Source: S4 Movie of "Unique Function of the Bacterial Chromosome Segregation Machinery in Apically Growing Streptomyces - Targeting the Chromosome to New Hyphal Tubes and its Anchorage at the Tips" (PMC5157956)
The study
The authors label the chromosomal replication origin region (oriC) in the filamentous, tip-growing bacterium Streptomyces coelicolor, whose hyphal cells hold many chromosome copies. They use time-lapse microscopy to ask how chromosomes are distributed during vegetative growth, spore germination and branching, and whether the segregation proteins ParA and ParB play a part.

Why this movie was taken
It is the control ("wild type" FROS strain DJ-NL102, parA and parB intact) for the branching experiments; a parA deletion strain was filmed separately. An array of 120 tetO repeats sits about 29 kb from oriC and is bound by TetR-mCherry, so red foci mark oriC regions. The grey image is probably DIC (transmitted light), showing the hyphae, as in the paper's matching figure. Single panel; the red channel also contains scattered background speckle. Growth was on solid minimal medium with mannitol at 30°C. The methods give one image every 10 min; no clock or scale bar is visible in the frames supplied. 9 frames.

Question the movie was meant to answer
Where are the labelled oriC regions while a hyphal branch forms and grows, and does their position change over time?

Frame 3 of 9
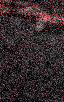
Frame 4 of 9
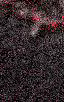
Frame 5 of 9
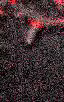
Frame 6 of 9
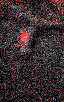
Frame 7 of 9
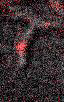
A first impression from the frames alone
On entry the oriC cluster outruns the growing tip, which simple cytoplasmic filling would not easily produce. Seen: between frames 5 and 6 the TetR-mCherry cluster goes from the mouth to well inside the branch, about two hyphal widths along it. The apex gains only a little over one width, so the gap to the apex closes. Inference: in a tube of constant width that fills only as its tip advances, the mean cytoplasmic flow is about equal to tip speed, so passive carriage should keep the gap roughly constant. A cluster moving clearly faster suggests a pull toward the tip, release of a chromosome stretched or held at the neck, or an entropic push into DNA-poor space. A fast central stream could also add speed. The notes left bulk flow open, and this step is the best kinematic evidence against it as the only cause. It rests on one interval, and the junction position is uncertain by a fraction of a width.

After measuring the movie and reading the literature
Chromosome origin briefly outpaces tip when entering branch
In the one branch that could be measured, a labelled bacterial chromosome region moved about 1.4 times as far as the growing tip during the ten minutes in which it entered, but one such step cannot show what moved it.

The deciding tests, inert tracers, faster imaging and a counted set of entries with and without ParA, cannot be run here. What follows establishes a movement in one branch, not its cause.

When a Streptomyces hypha branches, the new tube starts without a labelled chromosome origin and must receive one from the parent. The first reader noticed that, on entry, the origin cluster moved farther than the tip grew. In the one measured entry that is correct. Between frames 5 and 6 the cluster advanced 17.3±1.8 px and the tip 12.4±2.0 px, so the distance between them fell from 20.7 to 15.8 px. Drift cannot explain a distance measured within a frame. No comparable red signal lay in the branch in frame 5, and cluster brightness is similar before and after. Same identity is likely, although parent signal fell sharply across the step.

Whether the step is unusual is less clear. The next interval gives +3.1 px. The two after it give -4.6 and +9.4 px, but the cluster is then elongating and splitting, so they are poor evidence for simple movement. A rough remeasurement of an extending germ tube in movie S1 gives six changes from -3.1 to +5.4 px and one of -9 px where a focus splits. The entry step is thus not extreme, yet no clean later closing matches it.

Other branches give mixed help. A second wild-type branch, shown only as stills, also closes on entry by eye, from about 1.7 to 1.2 µm, and later reopens to about 1.6 µm. In the single parA deletion movie no compact focus enters in ten frames. That agrees with the paper's delayed entry but offers no speed to compare. Against a general catch-up, S7 Fig shows a flat average ParB-to-tip distance in 40 hyphae, though at 15-min sampling.

The argument against flow alone is reasonable for even plug flow (inference). It does not pick out a pull. Fig 3C shows intervals with the origin faster than the tip in both par mutants, so outpacing the tip does not require ParA. Elastic release or random motion could also supply the small excess.

The source paper reports the event, proposes that tip-bound ParA captures an origin and directs it into the branch, and plots origin against tip velocity. It does not isolate entry speed. The searches found no closer study. I judge this most likely an ordinary example of the paper's phenomenon. A true catch-up phase remains possible, at about 18%.

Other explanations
1. Active pull toward the tip, a real catch-up phase at entry (about 25%). For: 2 of 2 wild-type entries seen close; ParAB loss delays entry. Against: no average closing in S7 Fig; the paper favours anchorage and reports that oriC does not move toward the tip after duplication, though that concerns duplication, not entry.
2. Elastic release at the neck, entropic push or thermal locus motion (about 15%). For: loci subdiffuse in E. coli; the excess is about 0.3 µm in 10 min on the inferred scale; Fig 3C shows intervals with oriC faster than growth in ΔparA and ΔparB too (by eye), so outrunning the tip does not need ParA. Against: no direct measurement, and no diffusion constant for this organism was used.
3. Bulk flow alone (about 5%). For: the paper suggests flow may carry chromosomes. Against (inference): plug flow in a tube of constant width keeps the gap constant. A fast central stream could give 1.4x and is untested.
4. Identity swap or focus change (about 5%). For: large changes in parent signal and in junction brightness. Against: similar cluster brightness and no signal in the branch in frame 5.

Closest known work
Nearest, opened: PMC5157956 (source). Same event and proposed ParA targeting, with oriC and tip velocities plotted per interval. What is left as new is only the speed of the single entry step, which the paper does not isolate.
- PMC3718342 (opened, passages): ParA binds the polarity protein Scy at tips; a possible anchor, no oriC entry kinetics in the passages read.
- PMC13121528 (opened, passages): SMC loss delays chromosome entry into S. venezuelae germ tubes; same theme, different factor, no outrunning of the tip in the passages read.
- PMC6200837 (opened, passages): subdiffusion of E. coli loci; supports passive motion as a rival only.
- PMC4852455 (not opened; abstract seen): ParAB and elongation in sporulating hyphae, a different stage.

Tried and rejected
- Automatic tip finding in movie S1 failed in several frames; replaced by hand-guided profiles, whose tip estimates remain rough.
- Drift and junction placement as causes: rejected, since the gap is measured within one frame.
- My earlier statement that later gap changes are equally large: narrowed. The large later ones coincide with cluster elongation or splitting; the clean ones are smaller.
- ΔparA as a kinetic control: S5 shows no entry, so it gives no entry speed. Faint diffuse red in its branch at frame 8 was not counted as a focus.
- S2 and S3 movies show extending tips, not branch entry; viewed but not measured.
- Not run: measurement of the Fig 6A stills by script (the image was not in the sandbox).

